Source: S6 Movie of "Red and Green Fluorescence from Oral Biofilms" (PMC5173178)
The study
The authors inoculate microfluidic flow channels (BioFlux) with saliva from human donors, feed them artificial saliva medium with serum (to simulate gingivitis) or sucrose (to simulate caries conditions), and follow biomass and natural red and green fluorescence over time.

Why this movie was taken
It is the typical example of red fluorescence for the condition with 0.2% sucrose under aerobic conditions; which donor is not stated. Saliva was left 1 h at 37°C for microbes to attach, then medium flowed at 0.5 dyn/cm². Single-panel composite: brightfield (grey; darker areas are used as the measure of biomass) overlaid with red autofluorescence (excitation 405 nm, emission 630/75 nm). No dye was added. Brightness and contrast were adjusted for display. 20x objective; image height corresponds to the channel width (channel dimensions given as 75 x 350 µm); no scale bar. The paper states one image every 10 min for 12 h, but the file has 121 frames, so the frame interval is uncertain. The paper says the saliva inoculum also brings in buccal epithelial cells.

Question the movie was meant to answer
How does the material in the channel change over time under aerobic sucrose conditions, and is there red autofluorescence, and if so when and where?

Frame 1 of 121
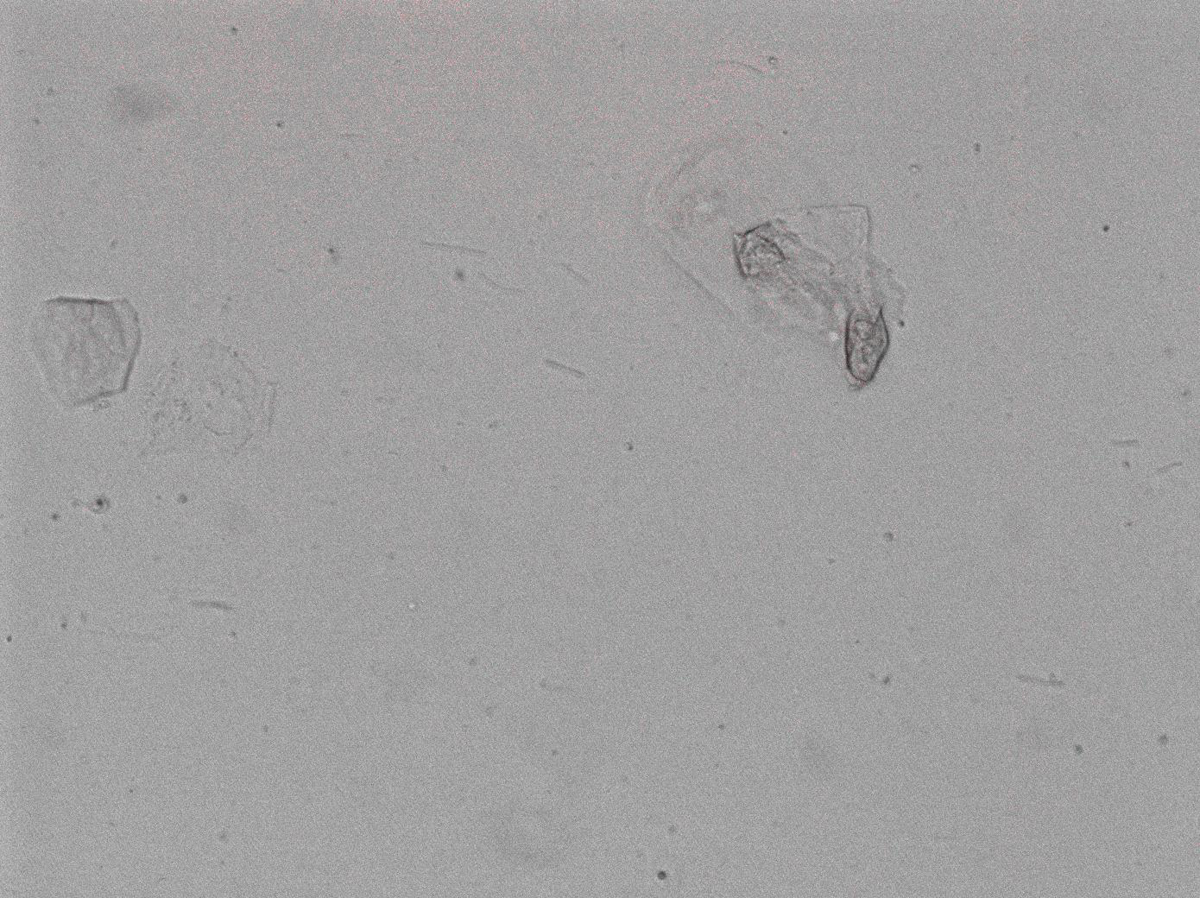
The system is a young oral biofilm: a mixed salivary community that has had an hour to settle on the channel wall and is now to be fed artificial saliva with 0.2% sucrose under gentle flow and in air. In other work, oral streptococci ferment sucrose to acid and use glucosyltransferases to build sticky glucans from it, so attached founders can grow into cohesive microcolonies. Some oral bacteria also accumulate porphyrins, which absorb near 405 nm and emit red light, so unstained cells could reveal that metabolism; other natural fluorophores are possible. The experiment asks whether biomass builds up here and whether it becomes red-fluorescent.

At present the community is at the founding stage, with most of the wall bare. Large, thin, polygonal cells, some overlapping or folded at their edges, are most likely shed buccal epithelial cells, and they make up most of the visible material. Scattered dark dots could be single microbes, small clusters or salivary debris, and the short, thin rods may be filamentous bacteria. No microcolonies are evident. The red channel shows only faint, diffuse speckle across the upper channel, and it does not follow cell outlines, so it is probably background rather than bacterial fluorescence.

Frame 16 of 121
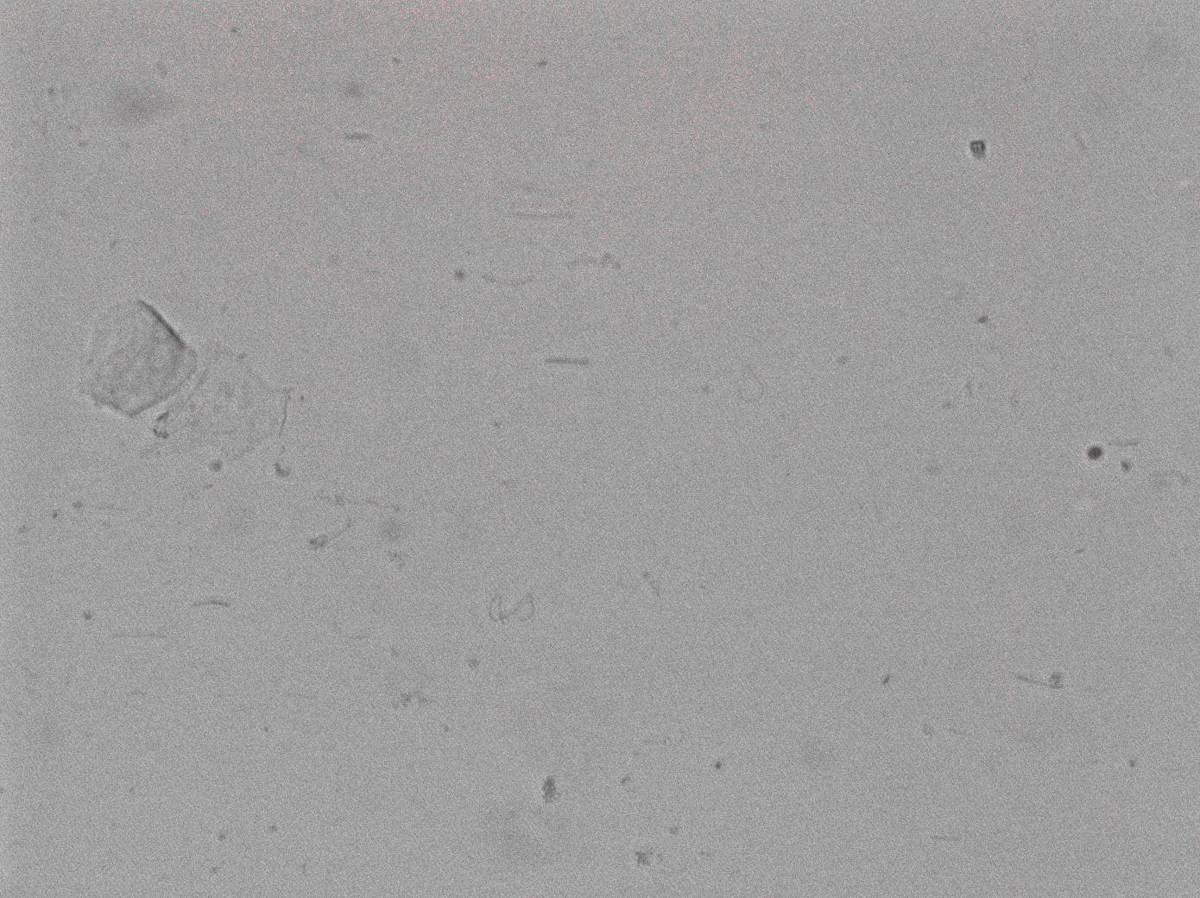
The community has moved from settling to early growth, while flow strips away weakly held material. The large folded epithelial clump is already gone in frame 2, probably sheared off once flow began. Between frames 6 and 7 another epithelial cell turns and shifts against its neighbour, so it was only partly anchored, and it then stays in its new pose. One thin rod also swings into line with the others by frame 2, and several rods then stay put without obvious lengthening.

Other founders enlarge where they sit. A dot near the lost epithelial clump grows steadily into a compact body about 7 µm across (taking the image height as 350 µm), and short threads elsewhere lengthen into wavy or looped forms. This fits bacteria dividing in place, with chains probably buckling where part of them is stuck to the wall. Streptococci are plausible, but shape alone cannot identify them, and captured cells from the flow may add to the clusters. Blurred bodies seen in single frames are probably drifting past.

Most of the wall is still bare. Red signal remains diffuse and does not follow the new clusters, so bacterial red fluorescence is not yet evident.

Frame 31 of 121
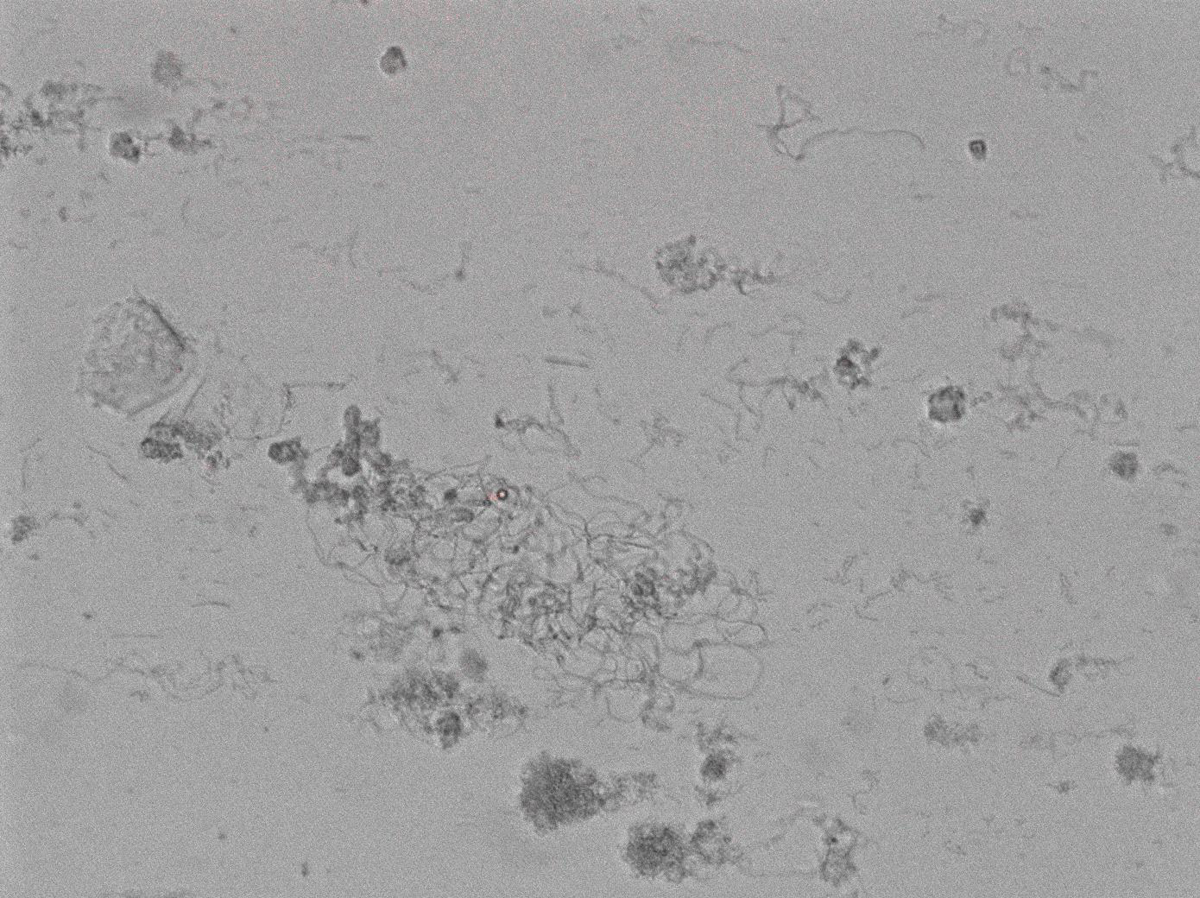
The community has entered rapid growth in place, and its founders are building different colony forms. The looped thread of the last note roughly doubles in length every two to three frames at first, folding into wider loops, and by frame 31 it has merged with a neighbouring tangle into one mesh. Over the last frames the covered wall area also doubles about every three frames, reaching some 6%. Such steady growth favours division over capture, with daughters probably staying linked as chains, as many oral streptococci do.

Other founders become dense, rounded microcolonies. In Streptococcus mutans, glucan made from sucrose turns loose chains into tightly packed clusters (PMC13101519), so the two forms here could reflect different glucan production; matrix is not visible. One founder downstream of the mesh, a faint dot around frame 18, becomes a dome about 14 µm across with a dark rim and pale centre.

Growth is uneven: a straight rod does not lengthen, and the compact body near the lost epithelial clump stops enlarging at about 7 µm around frame 20.

A tiny red spot and a ring-like body arrive together in the mesh at frame 30, absent one frame earlier. It is probably a newly caught fluorescent particle or cell; the colonies themselves show no clear red signal.

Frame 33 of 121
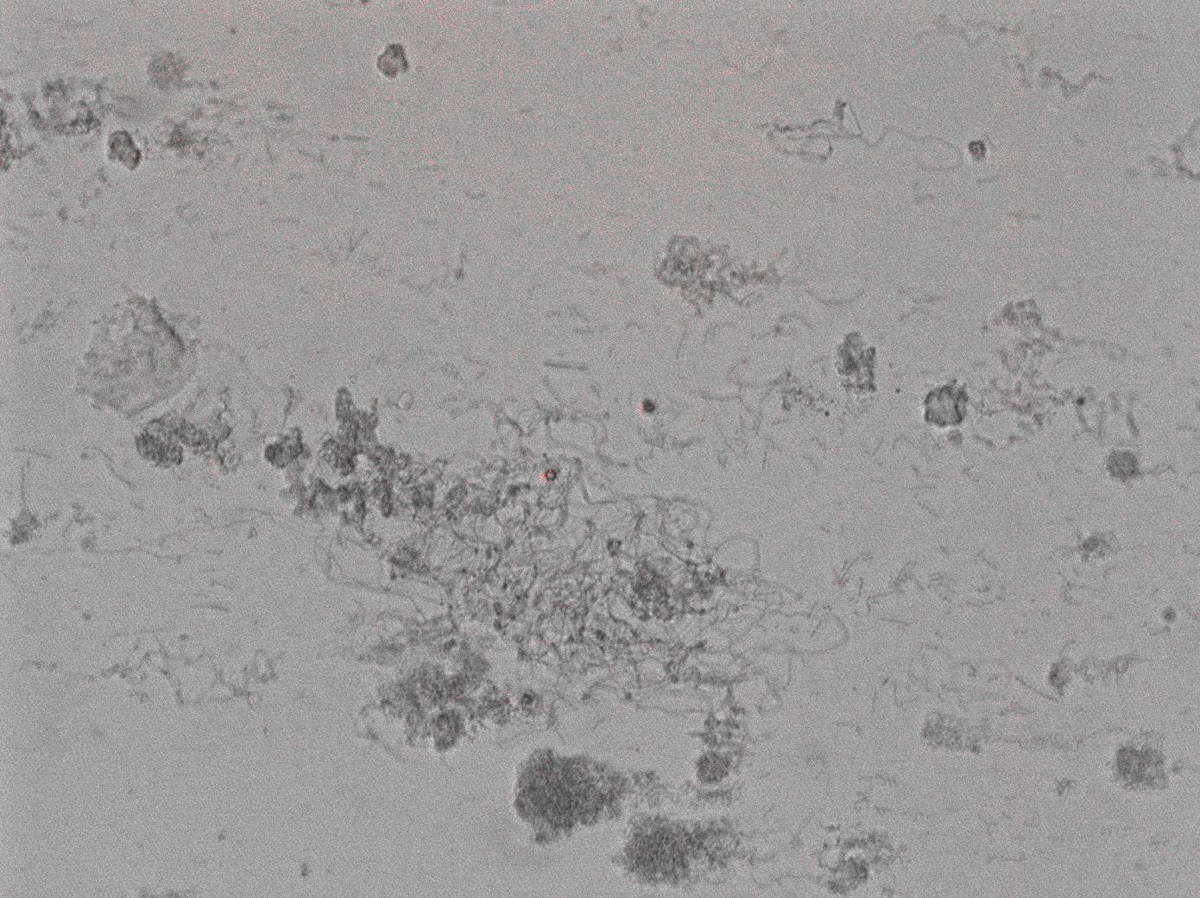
The mesh is still growing and being combed downstream, while the red signal now looks tied to compact bodies that travel, not to the growing bacteria. The ring-like body has moved roughly 20 µm (taking the image height as 350 µm) along the mesh's upper edge, and its red spot keeps pace. A second dark body with red arrives above the mesh: at frame 32 a similar one lies roughly 70 µm upstream of where it sits at frame 33, so it was probably rolling or hopping along. Both bodies show red with the same small offset toward the upstream side, which probably reflects image registration, so the red likely comes from the bodies themselves rather than from neighbouring chains, as the last note left open. Bodies about 5 µm across could be yeasts, tight bacterial aggregates or food debris, and the fluorophore is unknown.

Chains meanwhile push loops past the mesh's downstream edge and the strand network fills in, while the folded thread upstream of a small cluster gains a new loop. This fits continued division with drag bending the slack. The rounded microcolonies keep pace, the larger one gaining roughly half in outline area in two frames, but remain without clear red fluorescence.

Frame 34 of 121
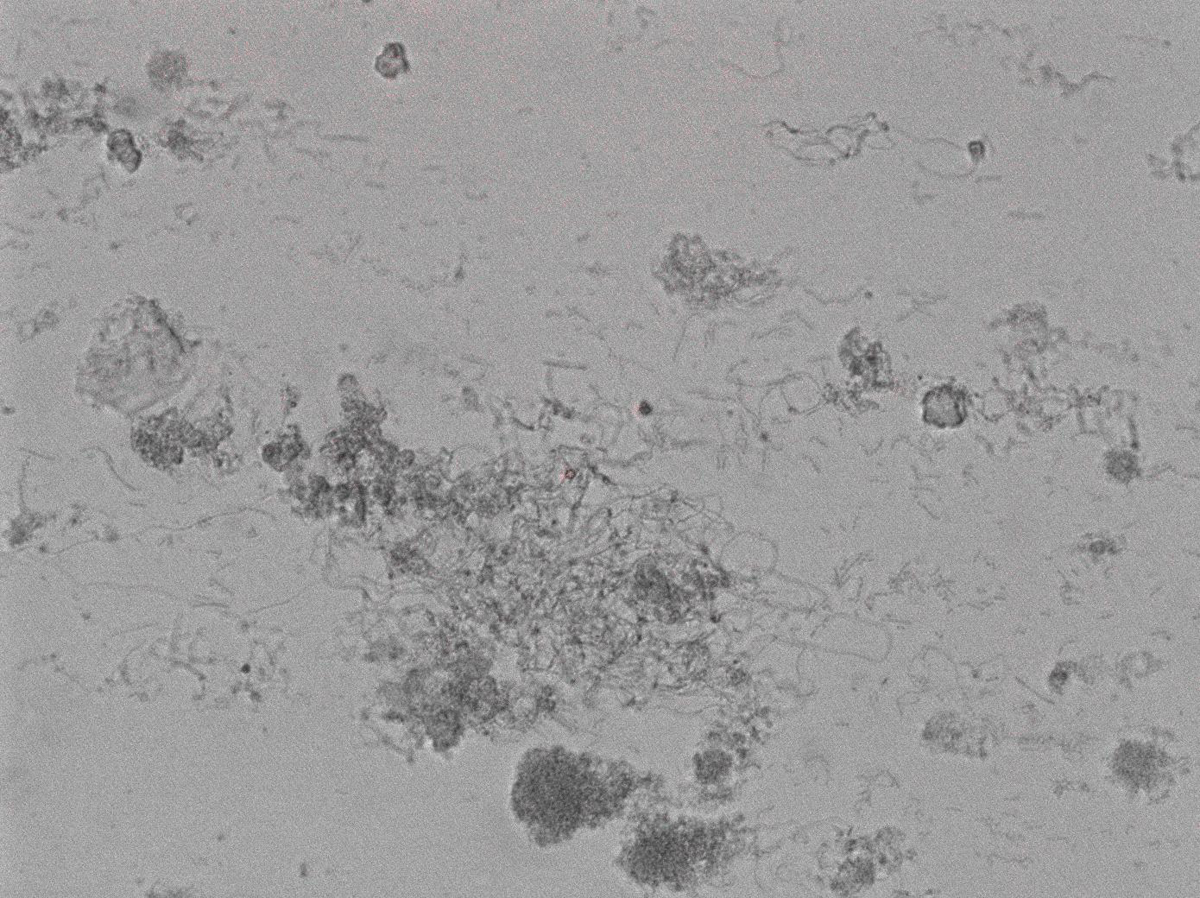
The mesh is rearranging as well as growing: its chains probably stay anchored at scattered points while drag and the lengthening of stuck strands slide the slack between them. The dense upstream clumps and rounded microcolonies hold position, and the larger microcolony gains about a sixth in outline area, as expected for one frame of a three-frame doubling. Strands within the mesh change course, its denser inner knot shifts a few micrometres downstream, and the longest trailing loop reaches roughly 15 µm farther. Near the small cluster above the mesh, the folded thread also spreads its doubled section downstream, again consistent with division feeding out slack.

The ring-like body moves another 8 µm or so downstream and its red signal goes with it. It could be riding on a strand or rolling along the mesh. The second red body, by contrast, has paused: it stays put relative to nearby colonies after its earlier travel, so it is held at least briefly. Neighbouring chains and microcolonies still show no clear red fluorescence.

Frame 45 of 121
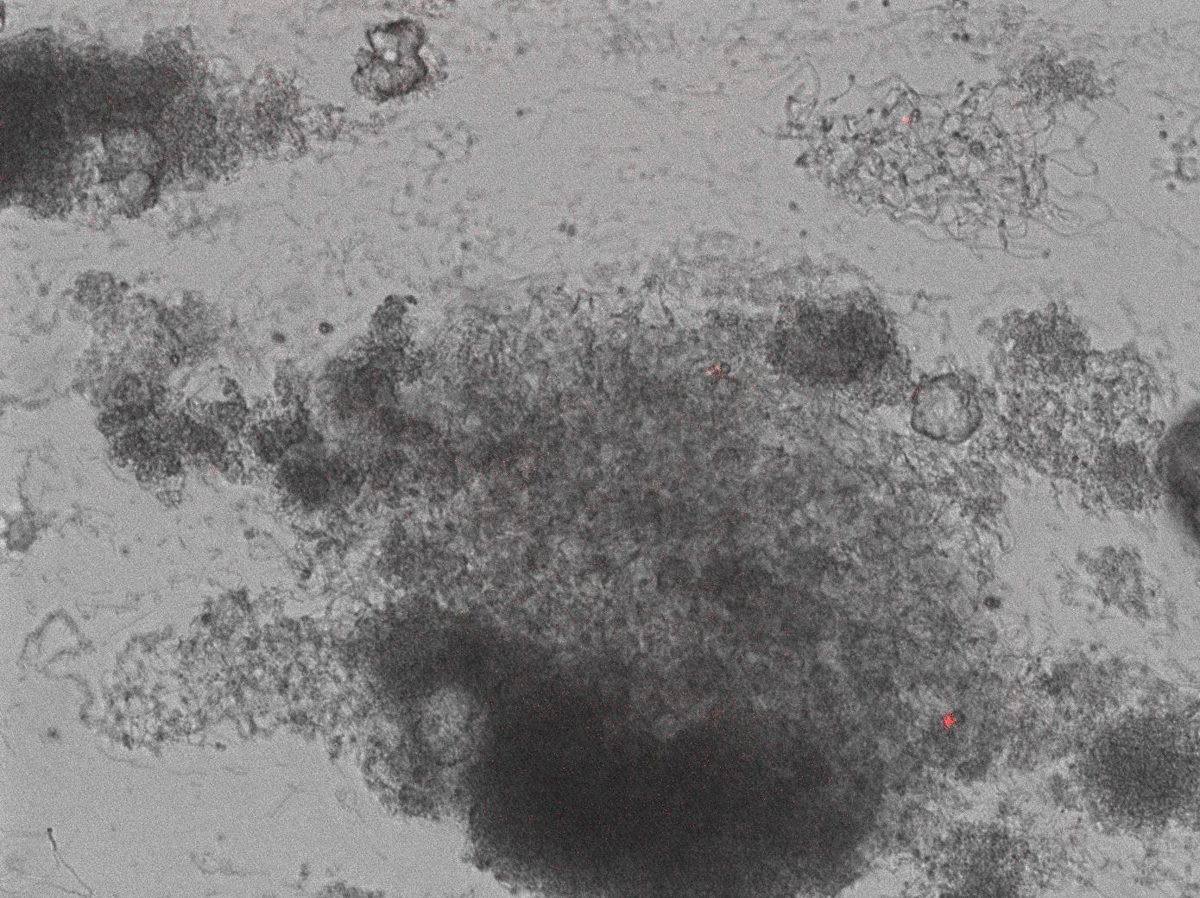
The community is shifting from separate colonies to a continuous biofilm, as division fills space faster than flow removes material; covered wall rises from about 12% to 53%. The mesh front advances about 90 µm downstream while its gaps close, and the two large rounded microcolonies fuse by about frame 41 into a nearly opaque mass, suggesting many stacked cells. The folded thread near the channel's upper side repeats the mesh's history, looping into a second tangle. The dark-rimmed, pale-centred microcolony beyond the mesh keeps its place and widens to nearly 30 µm.

Drag also joins colonies: one compact colony slides roughly 20 µm between frames 39 and 41, then meets its downstream neighbour by frame 42 and merges with it, so cohesion probably exceeds its grip on the wall. A dark, rounded mass at the downstream margin appears only at frame 45, too abruptly for local growth; it is probably a detached aggregate.

The second red body left by frame 36, so its attachment was brief. A brighter one appears then, reaches the mesh's leading edge by frame 38 and creeps outward with it. Faint red grain overlies the dense biomass, but it is no stronger than over the bare upper wall, so bacterial red fluorescence remains unproven.

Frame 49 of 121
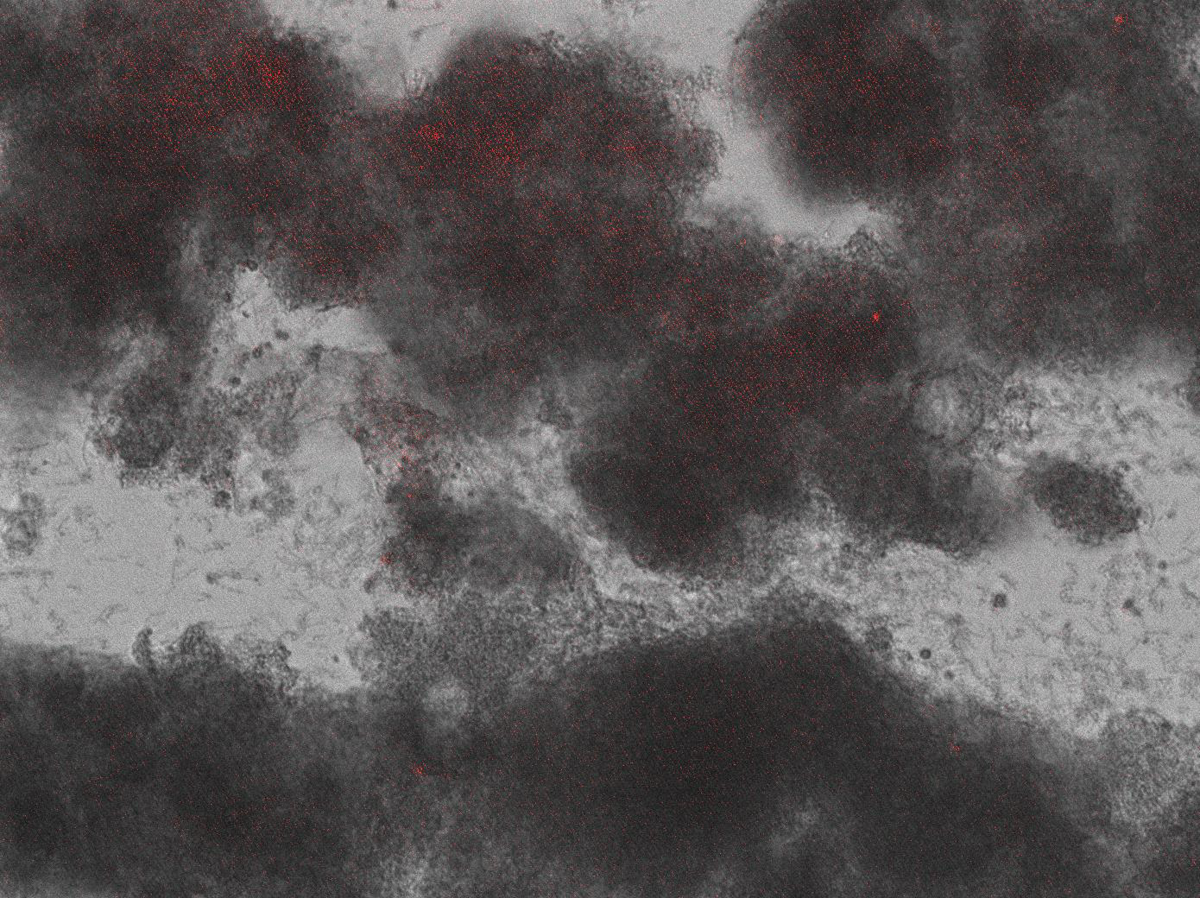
The community has switched from steady growth to wholesale detachment and re-lodging, because large pieces of biofilm hold together better than they grip the wall. Growth simply continues to frame 46. One frame later the upstream part of the mesh and the looped tangle near the upper side have gone, exposing wall that still holds scattered cells, while a thick mass lies downstream, probably rolled-up mesh and shed pieces. By frame 48 that has broken into separate clumps, and at frame 49 far larger masses fill the upper channel, much too fast for division, so most were probably shed upstream and snagged here. The fused lower colony keeps its place. The rimmed, pale-centred microcolony, buried at frame 47, reappears in place at frame 48, so anchorage is uneven.

Red signal first follows biomass at frame 47, in the new downstream mass and in the upper upstream mass, which also carries a bright compact body. By frame 49 it is diffuse and patchy in the upper aggregates, yet about four times weaker in the similarly dark lower mass. Opacity-related noise alone, my earlier caution, therefore explains it poorly. Porphyrin made upstream before the pieces arrived is possible, though the producers remain unknown.

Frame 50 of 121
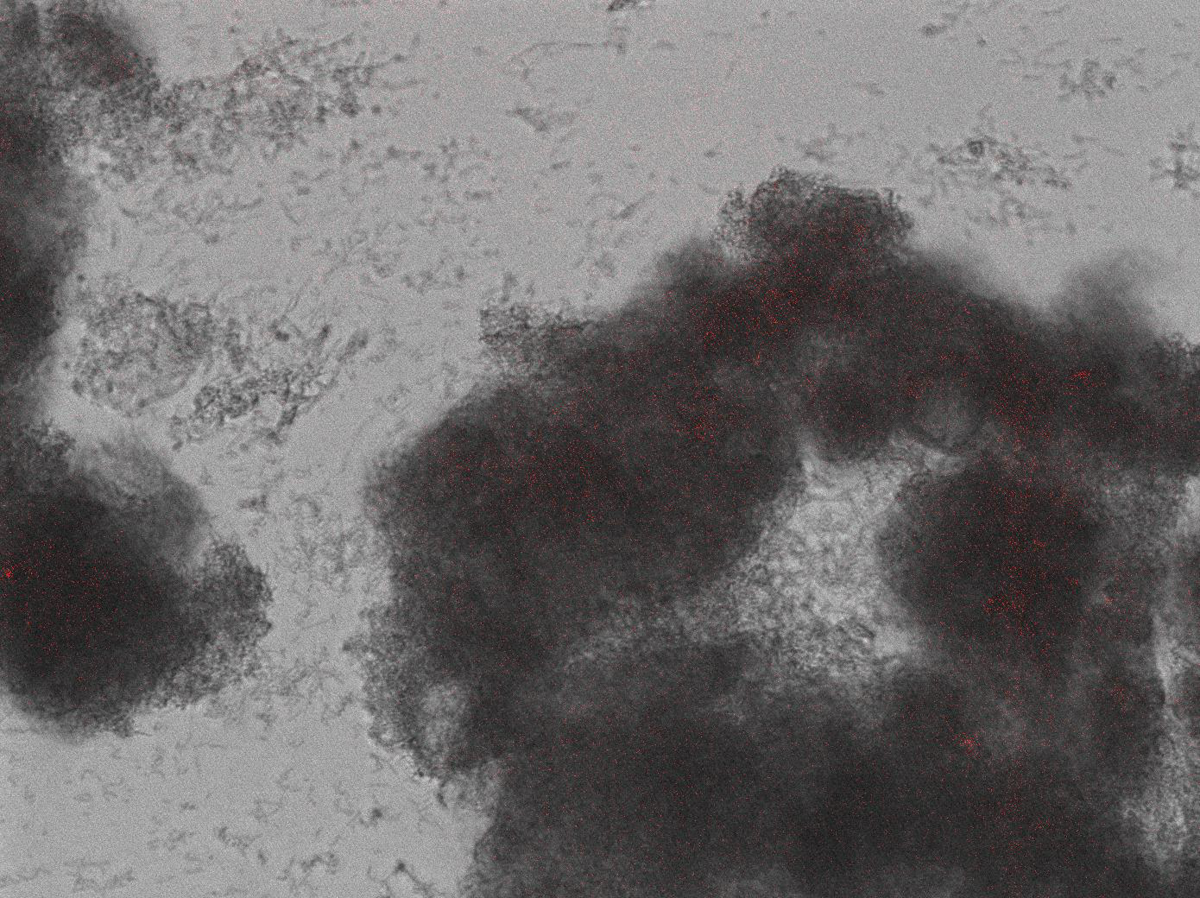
The biofilm is sloughing again: drag has carried off most of the aggregates lodged along the upper side and upstream, while new or rearranged material packs into one large mass further downstream. The dense biomass lying along the lower side upstream has gone too. A single frame is too short for death or growth to explain this, so it is mechanical turnover, probably of cohesive pieces that block flow until drag exceeds their grip.

The stripped wall still holds scattered short cells, chains and a few thin patches, so some cells stay behind and could seed regrowth. The ring-outlined body and a pale rounded patch near the lower mass keep their places, showing that some anchorage survives beneath the moving biomass.

Weak, patchy red signal now lies within the downstream mass, while the cleared upper wall shows only faint speckle. Loss of the red along with the aggregates supports a source within the biomass, although its identity, and some contribution from noise over dark material, remain open.

